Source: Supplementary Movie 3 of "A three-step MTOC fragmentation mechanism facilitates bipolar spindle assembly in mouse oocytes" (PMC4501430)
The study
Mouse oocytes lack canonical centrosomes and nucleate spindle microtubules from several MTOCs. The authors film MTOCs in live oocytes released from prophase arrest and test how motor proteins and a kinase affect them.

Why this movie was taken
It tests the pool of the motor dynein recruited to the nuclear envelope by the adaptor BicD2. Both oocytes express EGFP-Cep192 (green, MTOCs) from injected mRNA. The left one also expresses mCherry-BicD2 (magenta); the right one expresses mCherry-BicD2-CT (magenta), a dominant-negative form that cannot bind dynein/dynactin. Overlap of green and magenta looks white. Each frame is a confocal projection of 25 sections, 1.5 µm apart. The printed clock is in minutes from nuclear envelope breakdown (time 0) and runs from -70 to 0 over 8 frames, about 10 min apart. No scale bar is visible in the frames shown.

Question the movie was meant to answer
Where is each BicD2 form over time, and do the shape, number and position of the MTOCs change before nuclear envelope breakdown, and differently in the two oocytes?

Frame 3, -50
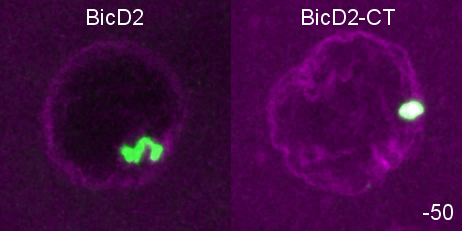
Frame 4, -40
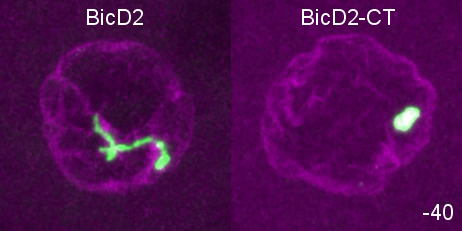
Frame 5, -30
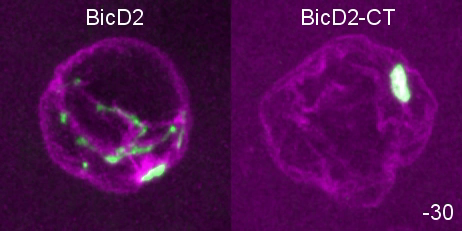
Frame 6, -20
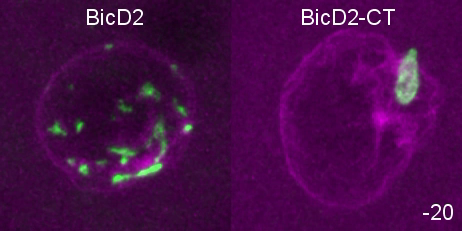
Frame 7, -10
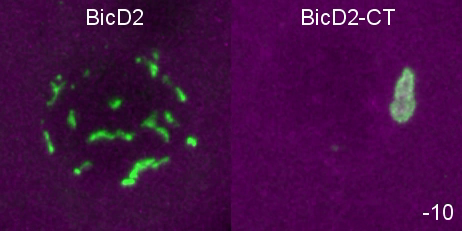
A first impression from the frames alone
The strongest BicD2 enrichment lies beside the least dispersed MTOC material. Seen: at -30 BicD2 is brightest in a fan on the nuclear side of the one compact remnant, while material with less BicD2 beside it is already beaded and spread. At -20 the fan has weakened and the remnant is drawn into two pieces with a thin bridge. Inference: local BicD2 amount does not simply predict stretching. BicD2 that has run to microtubule minus ends may no longer be anchored and so may not pull, whereas sparse, anchored BicD2 farther out would. Alternatively the fan is envelope gathered into folds at the MTOC, or the remnant is simply larger and stiffer.

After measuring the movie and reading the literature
BicD2 is brightest beside one unstretched MTOC lump
In one mouse oocyte, 30 minutes before the nuclear envelope breaks down, the motor adaptor BicD2 is brightest in a fan beside the thickest remaining MTOC lump, probably where envelope is folded, but one movie cannot show whether that BicD2 is pulling.

Mouse oocytes draw their MTOCs into ribbons before the nuclear envelope opens, and the source paper attributes the pulling to dynein held on the envelope by BicD2. The first reader noticed that BicD2 is brightest beside the piece that has stretched least, and suggested that local BicD2 does not predict stretching. The tests that would decide this cannot be run here: there is no membrane, pore or dynein channel, and 10 min steps do not allow fragments to be followed.

The picture is real in the one oocyte available. At -30 the BicD2 peak lies 11 px from the compact remnant, where green is nearly absent. It lies on the nuclear side only (158 against 21) and is about 2.5 times the median rim. Of 8-11 green objects the remnant is first in both width and nearby BicD2. Among all objects, however, the two show no consistent relation, so the contrast is one remnant in one oocyte.

What happens next is ambiguous. By -20 two pieces with a thin strand lie where the remnant was, spanning about 55 px. Yet the main body kept its length, 28.9 then 29.0 px, while thinning, and a nearby ribbon may have supplied the second piece. A tile-based forward test gave, if anything, less loss of green where BicD2 was high at -30 (rho -0.55 or -0.39, p 0.03 or 0.14, 16 non-independent tiles), and no clear relation in the other intervals. This speaks against a simple 'more BicD2, more dispersal', but thick lumps disperse late anyway.

The fan's fading is not specific: BicD2 left the whole envelope, with the median rim falling to 36% and the fan to 57%.

I favour folds of envelope gathered at the MTOC, at about 60%. BicD2 cords run from the fan and carry ribbons, and BicD2 follows MTOCs in general. In the one BicD2-CT oocyte a bright cord node also forms, though away from the MTOC, so brightness need not mean motors that have run to minus ends. Idle, converged BicD2 remains possible, as does true enrichment per membrane area.

The paper already states that BicD2 is enriched at MTOC-containing invaginations, and Fig. 2g prints this fan. Supplementary Figs 2, 5, 7 and 10 do not compare BicD2 with fragment shape. Envelope invaginations caused by centrosomes are known in somatic cells. What remains is a single-oocyte remark worth a faster movie with a pore marker.

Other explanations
A. First reader: BicD2-dynein converged on minus ends is no longer anchored and does not pull, about 15%. For: one-sided accumulation; main body not longer at -20; negative tile correlation at -30. Against: the fan fades more slowly than the rim; in 1 of 1 BicD2-CT oocyte a cord node also appears at -20 (130 above background, median rim 41), about 49 px from the MTOC, so a bright node can form with a form that cannot bind dynein. It is not at the MTOC, and endogenous BicD2 remains, so this control is weak.
B. More BicD2 or more pores per membrane area at the MTOC, still anchored: about 20%. Not separable from folds here.
C. Edge or projection effect without folds: about 5%. Tangential rim alone gives a median of 73.
D. Bleed-through or saturation: under 1%.
For the two pieces at -20: splitting of the remnant (clipped green 50.0k, then 39.8k + 18.6k; total green also rose from 239k to 284k) or arrival of another ribbon (a ribbon end lay at (112,159) at -30, about 20 px away). Undecided.

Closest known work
PMC4501430 (source; opened): nearest. Same oocyte, BicD2 at invaginations containing stretched MTOCs. What is left as new is only the remark that the brightest patch is beside the compact piece (1 of 1 oocyte).
PMC10791920 (opened, passages): states that centrosome-mediated envelope invaginations were reported at G2-M (citing Georgatos 1997, Beaudouin 2002, Salina 2002, Turgay 2014) and that SUN proteins accumulate between separating centrosomes in a microtubule-dependent way. Same kind; differs: somatic centrosomes, no BicD2 against MTOC shape.
PMC2850381 (opened, passages): BicD2 bound to RanBP2 at pores recruits dynein in G2; differs: HeLa and U2OS, no MTOC stretching.
PMC10140047 (abstract opening only): phosphorylation activates BICD2, so amount need not equal activity.
The four primary invagination papers were not opened.

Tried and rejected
My own earlier reading, that the bright patch precedes stretching of the remnant: withdrawn, since the main body kept its length (28.9 to 29.0 px) and green share was lost less, not more, where BicD2 was high. Bleed-through and saturation: rejected. BicD2 against width across fragments: no relation beyond the remnant. Rotated-mask control: BicD2 follows MTOCs generally. BicD2-CT envelope as a control for bright nodes: one node, away from the MTOC; rim values touching its bright MTOC were not used. Other movies: no BicD2 channel described. Literature searches: no paper found comparing local BicD2 with MTOC fragment shape.

